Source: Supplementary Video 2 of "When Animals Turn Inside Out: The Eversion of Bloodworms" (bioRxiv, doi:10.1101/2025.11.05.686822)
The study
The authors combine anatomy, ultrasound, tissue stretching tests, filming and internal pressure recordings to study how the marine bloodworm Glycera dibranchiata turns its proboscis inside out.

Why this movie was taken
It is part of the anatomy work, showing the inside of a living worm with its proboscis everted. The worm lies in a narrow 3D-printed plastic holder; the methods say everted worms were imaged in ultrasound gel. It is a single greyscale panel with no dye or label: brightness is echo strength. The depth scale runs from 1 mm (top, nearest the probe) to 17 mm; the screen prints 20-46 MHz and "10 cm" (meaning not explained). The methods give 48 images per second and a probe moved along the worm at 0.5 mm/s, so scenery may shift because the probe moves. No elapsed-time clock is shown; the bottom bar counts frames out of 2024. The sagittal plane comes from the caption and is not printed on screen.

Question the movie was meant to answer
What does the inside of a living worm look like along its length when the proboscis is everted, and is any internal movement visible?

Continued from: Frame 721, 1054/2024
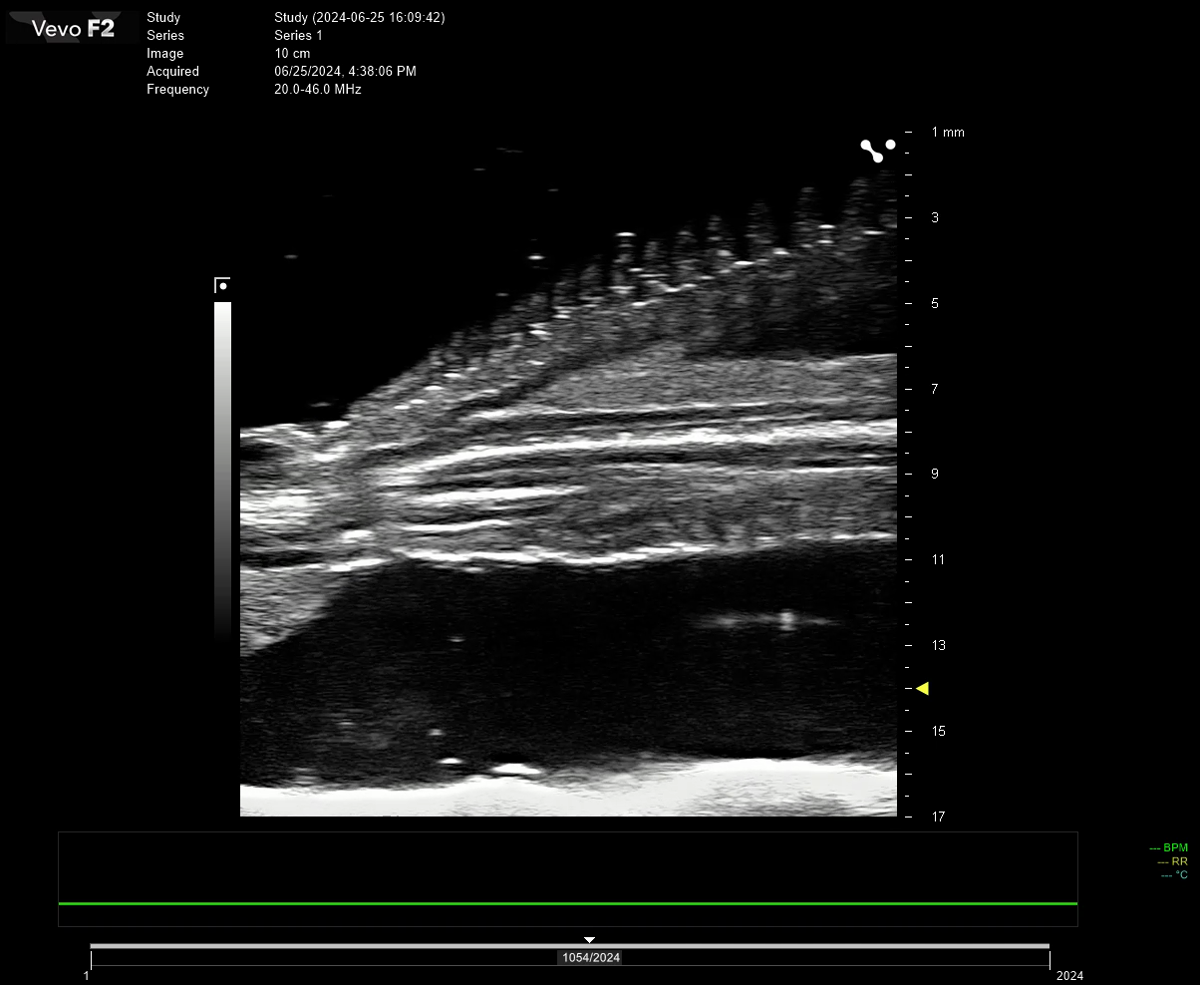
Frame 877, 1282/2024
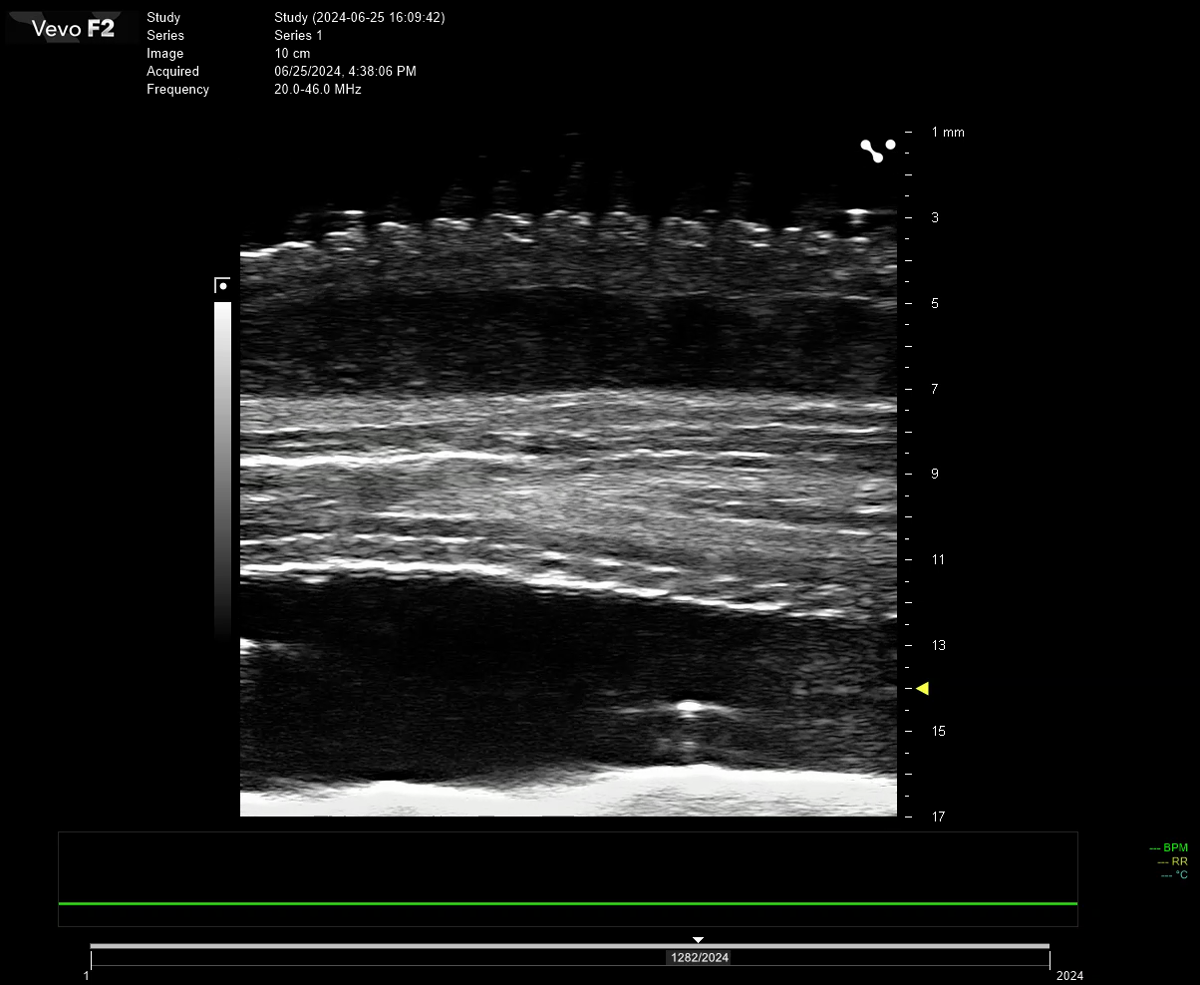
The trunk now appears as a broad tube, with its gut and probably retractor muscles bundled into a core beneath a fluid-filled coelom. The near wall levels out at about 3 mm while the far margin dips from 11.2 to 12.4 mm, so the trunk widens to about 9 mm. Rounded lobes about 1.3 mm apart fit annuli, so the faint spikes above them may be parapodia. A fine line near 4.8 mm is probably the body wall's inner face.

The dark layer beneath that line is in motion. Its faint echoes reshuffle between images while wall and core keep their patterns, and from about clock 1140 they move together away from the near wall toward the core, roughly as fast as the scan itself advances. Scatterers in fluid can do this; fixed muscle cannot. Sound pushing the fluid, sinking cell clumps or coelomic flow could drive it.

Wall and bubbles shift together by nearly 13 mm, as scanning predicts. At one matched position the wall-to-core distance grows by about 0.7 mm, and some strand ends lag. Because the far wall also sinks and gel marks below the worm sink more than one above it, scan geometry and sideways plane drift are likelier than contraction.

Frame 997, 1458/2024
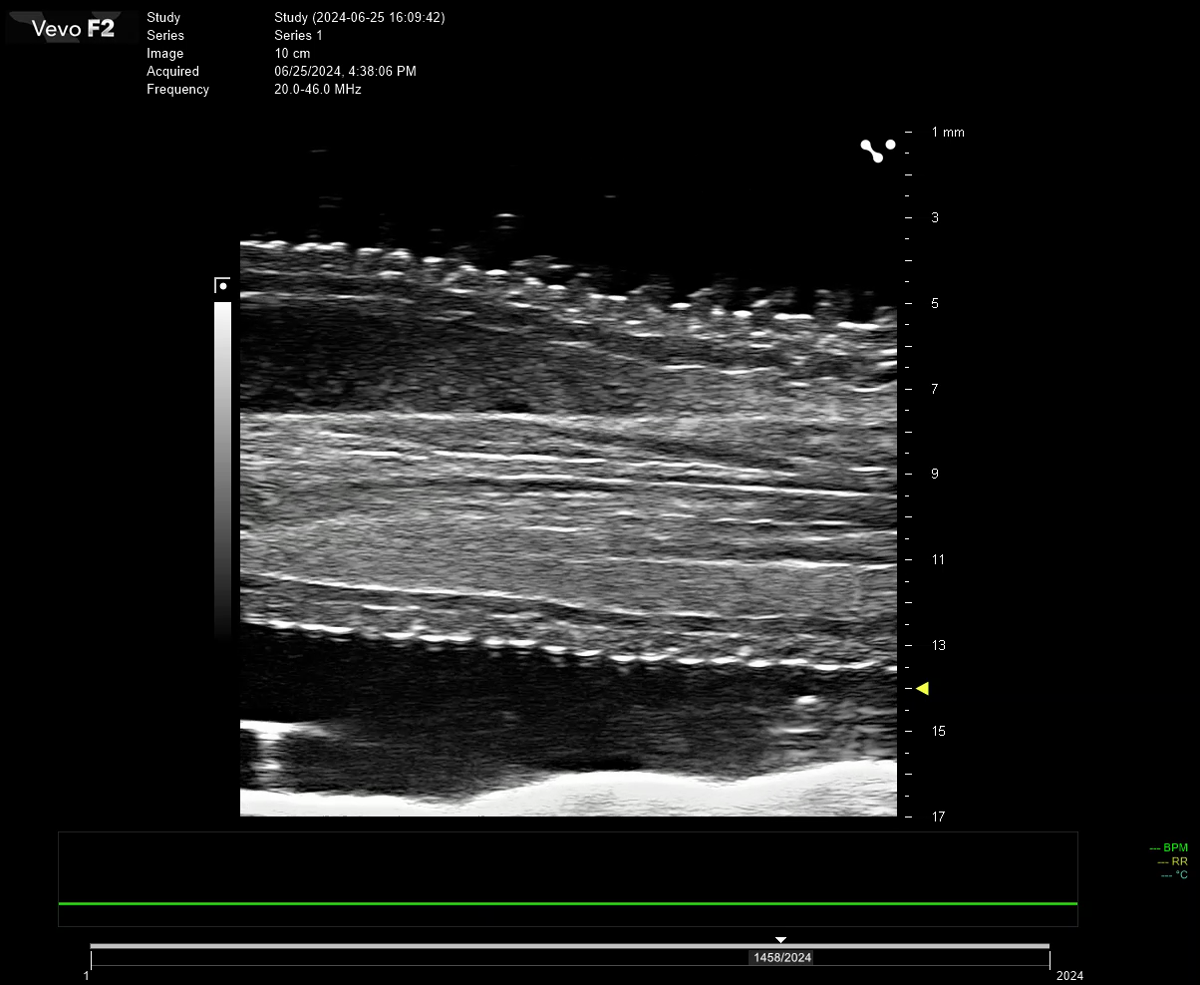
The worm's trunk now reads as a body wall around a strand-filled core, with a near-side coelomic space whose fluid is moving. A line about 1 mm inside the far margin parallels it, mirroring the near wall's inner line. That supports both as inner faces of a muscular wall, which finer beading, roughly 0.7 mm apart, probably marks with annuli.

Faint echoes in the dark layer still travel inward from the near wall toward the core, with a slight tailward lean, while wall and strands hold still. The layer tapers as the near wall slopes down and blends into grainier echoes without a sharp end. It is therefore more likely fluid that grows richer in coelomocytes tailward than muscle cut obliquely. The inward drift could be coelomic flow, sinking clumps or fluid pushed by the ultrasound beam.

Animal and bubbles shift together by about 10 mm and sit roughly 0.3–0.7 mm deeper at matched points, so this is mainly scan tilt, not sagging. One strand's visible front end lags, probably by leaving the plane. No contraction of the wall is detectable.

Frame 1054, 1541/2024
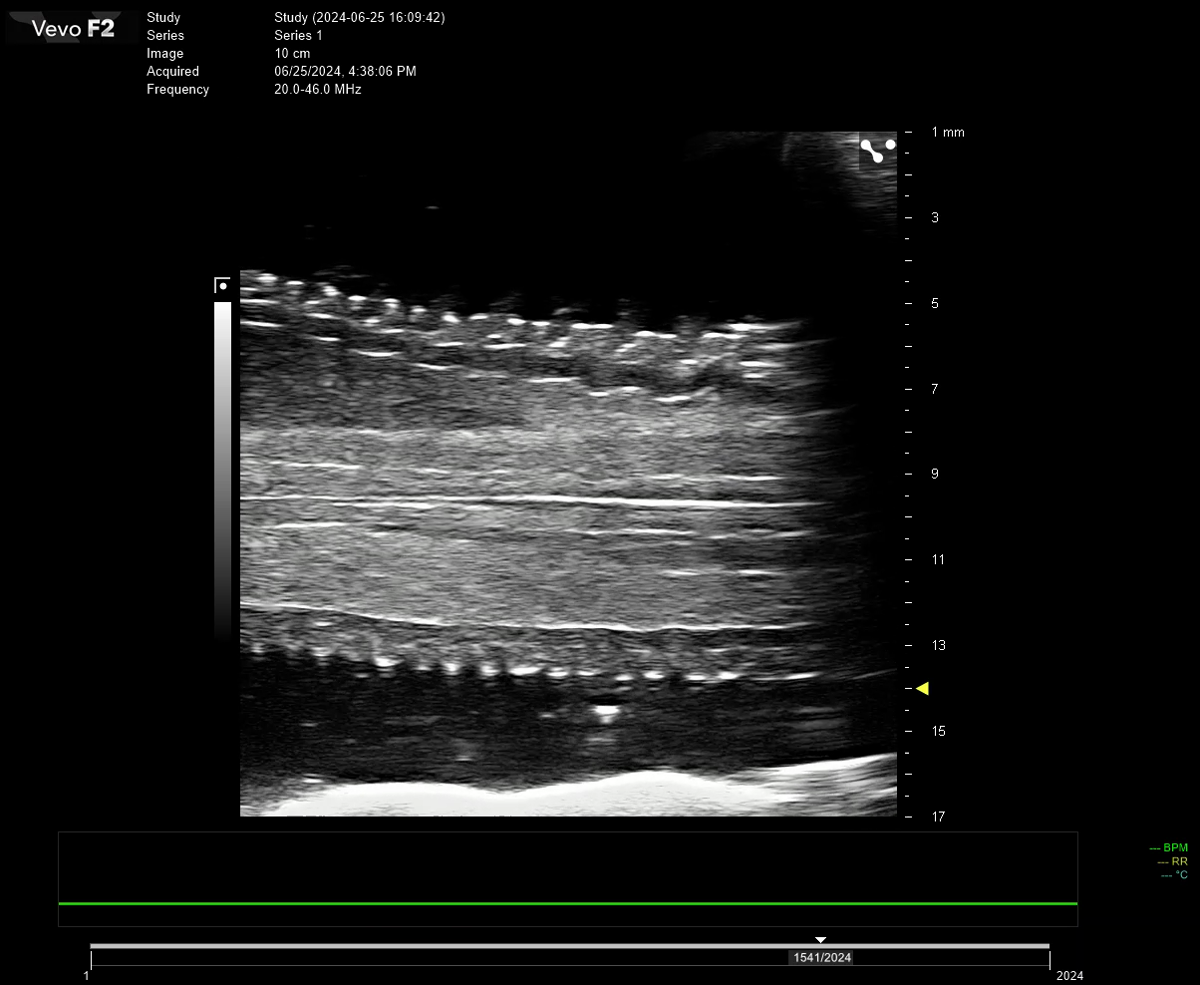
The worm's trunk keeps a constant calibre here, with no sign of a contraction wave, although its coelomic fluid still moves. Opposite the same bubble, the walls remain about 8.1 mm apart while animal and bubble shift together by about 4.7 mm and sit 0.2–0.3 mm deeper. The worm's apparent rear end is not its tail: wall, core and gel fade along nearly the same vertical front, while the far surface faintly continues. The probe is probably losing gel contact there.

Tailward, grainy echoes fill the trunk almost from one inner wall to the other, but they behave as two materials. The bright speckle just under the near wall, about 7–8 mm deep, rearranges between images and has a shifting, patchy border with the darker fluid. The equally bright core beneath it keeps its pattern. Coelomocyte-rich fluid over gut and muscle explains this better than packed muscle throughout. The near wall's inner face forms shallow scallops that travel with the body, probably muscle bundles or folds.

One strand near 11 mm shows only a short segment, which stays almost stationary as the wall slides past. Gut or retractor sliding is possible, but a changing intersection with the scan plane is likelier.

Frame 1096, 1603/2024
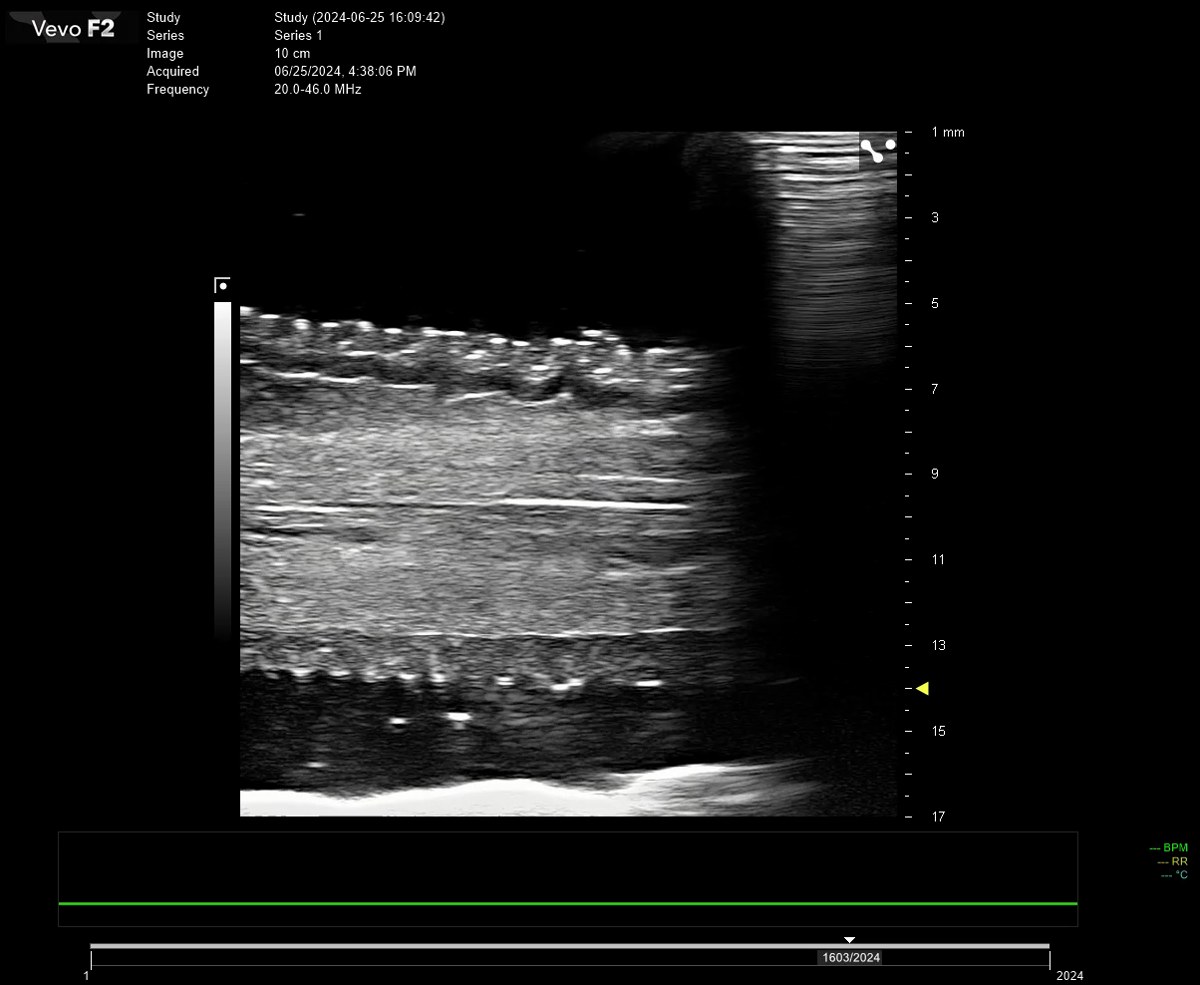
The worm's trunk wall stays quiet, a tube of constant calibre, while coelomocyte-rich fluid probably stirs beneath it. The walls remain about 8.1 mm apart beside the same bubble, and wall, scallops and bubble all shift together by about 3.4 mm, so there is no sign of a peristaltic wave.

The echo-poor near-side space has almost passed out of view, leaving speckle from about 7.5 to 12.6 mm deep. The outermost part of this speckle, above about 8 mm, keeps changing pattern from image to image, whereas the equally bright core below stays fixed to the body. The fluid space therefore probably continues tailward and looks bright because it holds more cells, rather than ending as a local pocket.

Two strands, near 9 and 11 mm, again have front ends that lag behind the wall, by more than 1 mm. The far wall's inner line also dims toward the front and stays bright tailward, although it belongs to the wall itself. Changing angle or plane therefore explains the lag better than gut or retractor sliding.

Widening reverberation at the probe face strengthens the lost-contact reading: the tail remains unseen.

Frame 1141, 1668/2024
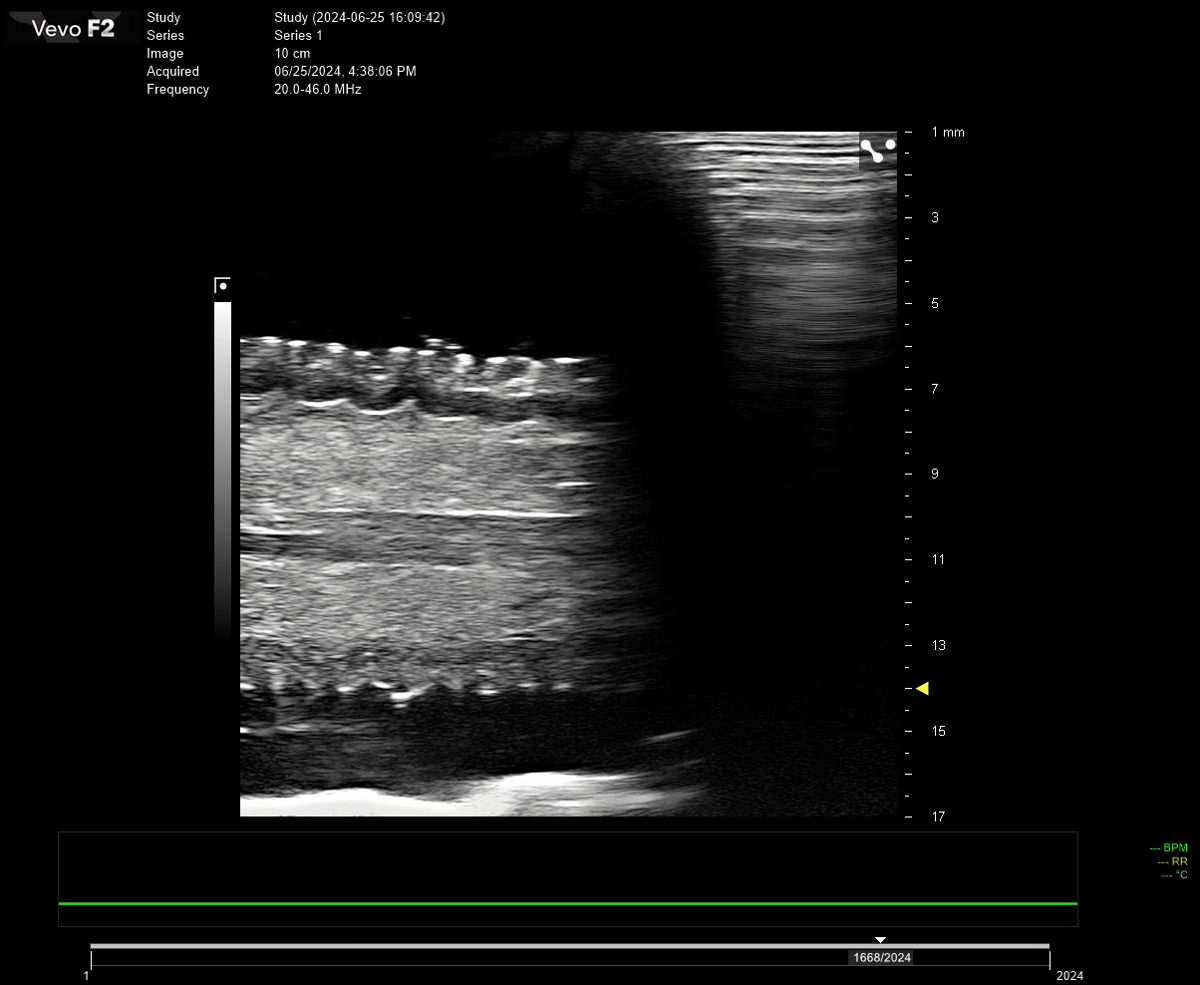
The worm's trunk wall remains at rest, and its core now shows clearer subdivision. Beneath the long strand near 9.8 mm lies a darker strip about 1 mm thick, bounded below by a fainter line near 11.1 mm, with grainy tissue on either side. Two roughly parallel faces around a darker interior could be a flattened gut, although a retractor bundle or a coelomic cleft would look similar.

Wall scallops, far-wall marks and holder contour all shift together by about 3.5 mm and sit about 0.2 mm deeper. The walls stay about 8.1 mm apart at matched points, so no contraction wave is passing. Speckle just inside the near wall still rearranges while the core holds its pattern, so coelomic fluid with cells probably continues along this side; no direction can be read from it.

The 11 mm strand, whose front end lagged earlier, now extends forward as a continuous line, while the far wall's inner line shortens to a trace. Such opposite changes favour altered plane or angle over internal sliding. Only about 1 mm of new trunk appears before contact is lost, and the tail remains unseen.

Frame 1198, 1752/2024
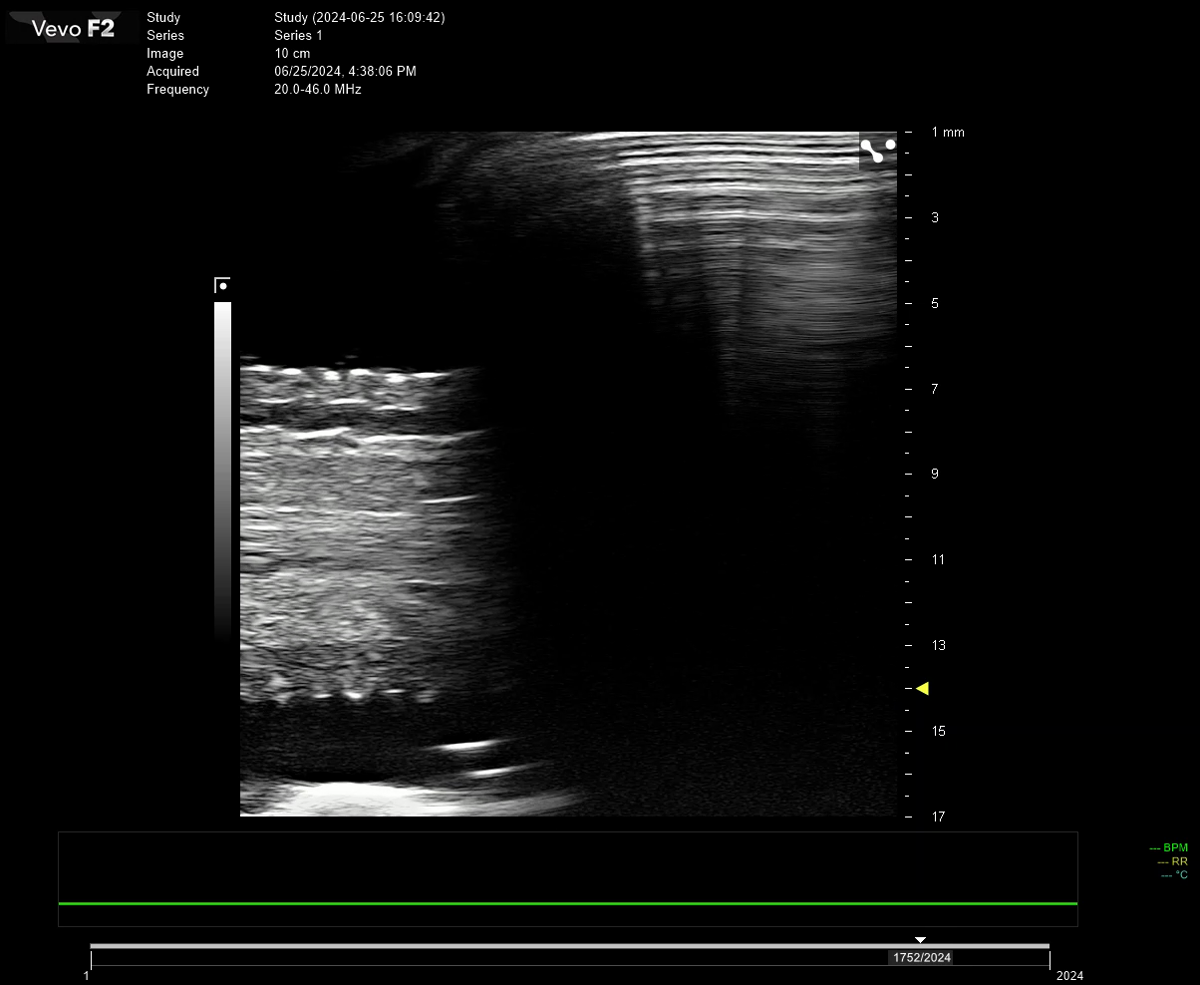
The worm's trunk stays at rest, and its body wall now separates into layers. Beneath the surface near 6.5 mm lies grainy tissue, a bright line near 7.3 mm, a darker band, then a sharp inner face near 8 mm. Circular muscle outside longitudinal muscle is the usual annelid plan and may explain this, although the dark band could also be a sliver of coelom.

The dark strip in the core narrows to a slit near 11 mm and closes tailward. This weakens my flattened-gut suggestion: a continuous gut should not end there unless it left the plane, and a coelomic cleft between tissues fits as well.

Wall, gel specks and holder shift together by about 4.2 mm, and a new strand near 9.5 mm keeps pace once it appears. The trunk narrows tailward from about 8.1 to 7.5 mm, but the part seen before was already tapering, so this is probably body shape or an oblique cut, not contraction. Coelomic flow remains unresolved and the tail unseen.

